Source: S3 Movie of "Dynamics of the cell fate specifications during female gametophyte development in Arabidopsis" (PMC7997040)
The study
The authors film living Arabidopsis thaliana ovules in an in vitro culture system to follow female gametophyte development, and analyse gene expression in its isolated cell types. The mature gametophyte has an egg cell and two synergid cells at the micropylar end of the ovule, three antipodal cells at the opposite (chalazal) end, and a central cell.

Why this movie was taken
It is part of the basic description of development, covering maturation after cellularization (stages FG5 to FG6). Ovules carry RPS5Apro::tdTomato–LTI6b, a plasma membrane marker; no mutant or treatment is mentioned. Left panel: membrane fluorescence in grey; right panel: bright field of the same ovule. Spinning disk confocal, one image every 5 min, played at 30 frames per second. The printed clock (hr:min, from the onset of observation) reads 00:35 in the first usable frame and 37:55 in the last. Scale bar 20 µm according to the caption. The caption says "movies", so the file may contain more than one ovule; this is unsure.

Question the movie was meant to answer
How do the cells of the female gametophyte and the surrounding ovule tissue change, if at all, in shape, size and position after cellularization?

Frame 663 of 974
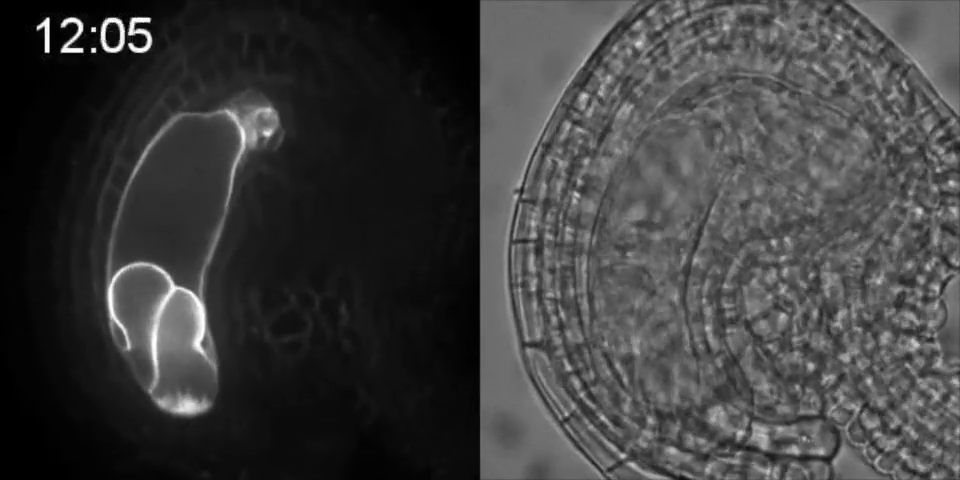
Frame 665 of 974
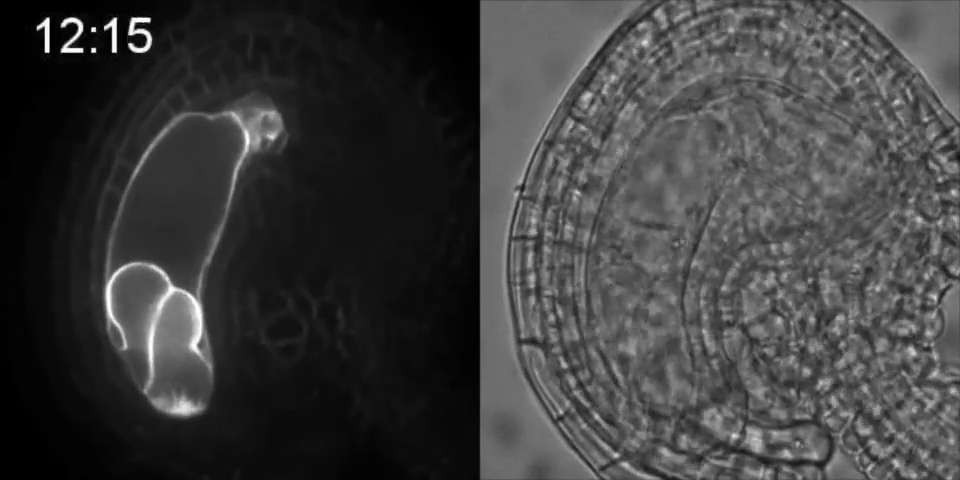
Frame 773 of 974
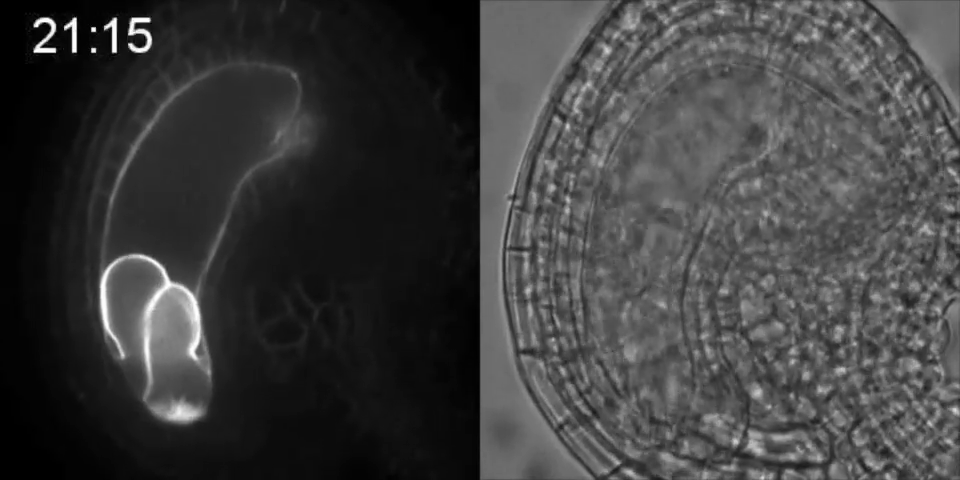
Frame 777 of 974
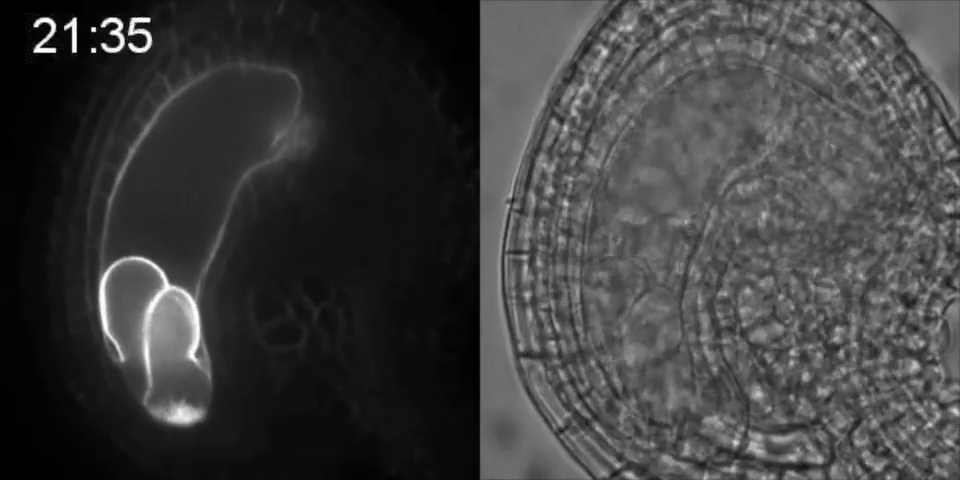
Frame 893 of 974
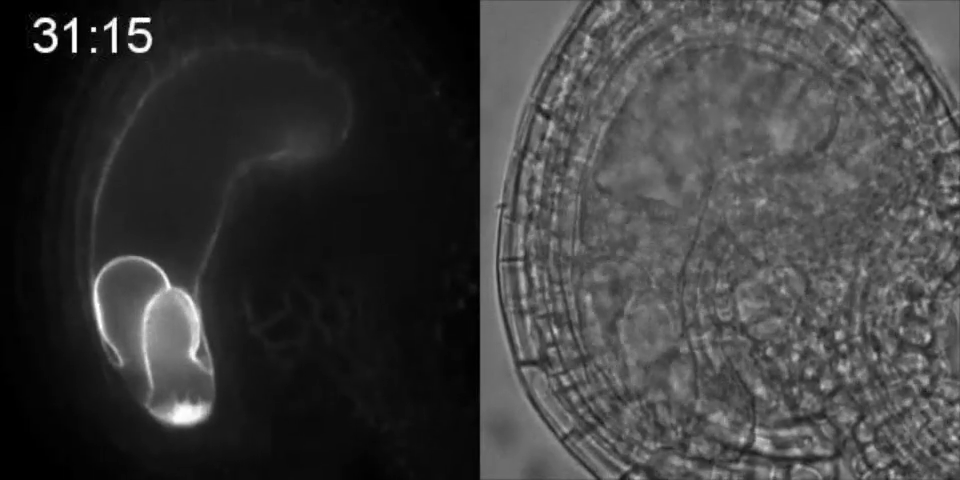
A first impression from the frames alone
The central cell breaks out beside the antipodals and hooks around them. Seen: the chalazal end widens into a shoulder by frame 657. By frame 683 a small bulge stands beside the antipodals, with a dimple between it and the boundary facing them. The bulge becomes a dome by 710, a lobe past the antipodals by 773, and a hook leaving them in a recess by 973. The antipodal-facing boundary does not simply balloon forward. Uniform pressure acting on evenly yielding surroundings would push the whole end forward, so a focal start suggests a weak spot. Inference: growth may follow degrading nucellus, while the antipodals or their walls act as a stiff plug. Local wall loosening by the central cell, or a three-dimensional sac rotating through the plane, are alternatives.

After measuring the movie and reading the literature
Central cell overtakes antipodal cells in one ovule
In one of two long-filmed Arabidopsis ovules the large central cell bulges out beside the small antipodal cells and grows past them toward the base of the ovule, while in the other ovule the antipodal cells stay at the tip of the advancing cell.

No z-stack of this ovule exists here, so its three-dimensional shape is untested, and the effect is seen in one of two long-filmed ovules.

After the Arabidopsis embryo sac has divided into cells, the central cell keeps growing toward the chalaza. In the second ovule of S3 it does so, in the plane shown, beside the antipodals rather than behind them. At 9:25 the antipodals cap its narrow end. By 11:35 the outer side is a flat shoulder, by 12:45 a dimple separates it from the antipodal-facing wall, and by 16:05 it is a dome. Corrected for tissue drift, the lobe tip then travelled about 43-46 µm in all and the antipodals 13-16 µm. Rays on the outer side lengthened three- to six-fold, while the ray facing the antipodals stayed at 31-49 px. Egg brightness was steady, and bright field shows the chamber extending into chalazal tissue.

The end state was over-read. After about frame 815 the antipodal glow blurs and fades, the central cell membrane and reference tissue also weaken, and the share of glow within the central cell outline rises from 0.21 to 0.78. The outline finally closes below and beyond the glow. The antipodals overlap the lobe in projection; a clean recess is not shown. A section effect therefore remains a serious rival, though the early bulge formed while everything was in focus.

The behaviour is not general. In the first ovule the antipodals stay at the advancing tip for 35 h and travel about 32 µm. The myb98 ovule of S14 has them at the tip of a hooked sac in both planes. S1, S2, S6 and S7 cannot test it. The authors' own scheme, Fig 8, puts them at the tip. This counts against antipodals being an obligatory stiff plug. Growth into yielding tissue past antipodals held on the inner wall is the simplest account, but no wall, nucellus or pressure data exist, so the weak-spot mechanism cannot be judged.

The authors report polar elongation of the central cell, collapse of chalazal tissue and apparently collapsing antipodals, and Fig 2C prints the dome and lobe from this very ovule, but they do not describe or measure the one-sided route. Other papers read cover nucellar degeneration making room for the sac and antipodal position and lifespan. What is left as new is a modest geometric variant of a reported process, in one ovule.

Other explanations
(a) Section or rotation effect: the sac expands around an antipodal group lying at another depth, or the ovule tilts. For: antipodal blur and 0.78 overlap late, reference softening late. Against: early dimple and dome form in focus. ~30% as main cause; very likely contributes after ~frame 815. Not testable without z.
(b) Antipodals as a stiff plug with a break at a weak spot (first reader). For: the ray facing them hardly lengthens. Against: in record 1 the antipodals travel ~32 µm after registration at the advancing tip, so they are not an obligatory fixed plug. ~15-20%, a possible mechanism inside the best explanation.
(c) Antipodals collapse and are pushed aside; the authors suspected collapse but could not determine it. For: their signal fades. Against: they are bright and compartmented while the dome starts (683-711), and fading may be depth. ~15%.
(d) Local wall loosening by the central cell; (e) in vitro culture effect: no test possible here.
(f) Drift or bleaching: rejected as the cause of the lobe.

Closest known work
PMC7997040 (source, opened) is the nearest: same ovule, same chalazal elongation with tissue collapse; left as new is only the one-sided overtaking in 1 of 2 ovules, which its Fig 2C shows unremarked. PMC11383837 (opened, passages): nucellar cells degenerate and give space to the sac; concerns mainly the nucellar tip, not the chalazal front. PMC5119737 (opened, passages): antipodals at the chalazal pole, degenerating in vivo within about three days after maturation; no overtaking. PMC7673560 (opened, passages): antipodals at the chalazal end; no growth geometry. Not opened: PMC7787667 (3D ovule atlas), Sedum papers PMC5756285, PMC6514081, PMC8052249 (listings only). Wang 2021 on nucellar degeneration and sac expansion was sought as PMC8248126 but is not in the open collection.

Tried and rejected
First watershed script failed; the second under-segments before ~frame 631, so early areas are not used. Antipodal position is a bright-spot estimate that blends with membrane late. Drift and bleaching tested and rejected as causes of the lobe. Looked for a repeat in record 1, S14, S2, S6, S7, S1: none. A mistyped id (PMC8126248) opened an unrelated paper and is not used. Six literature searches listed no description of a central cell growing past antipodals; they cover only open titles and abstracts.

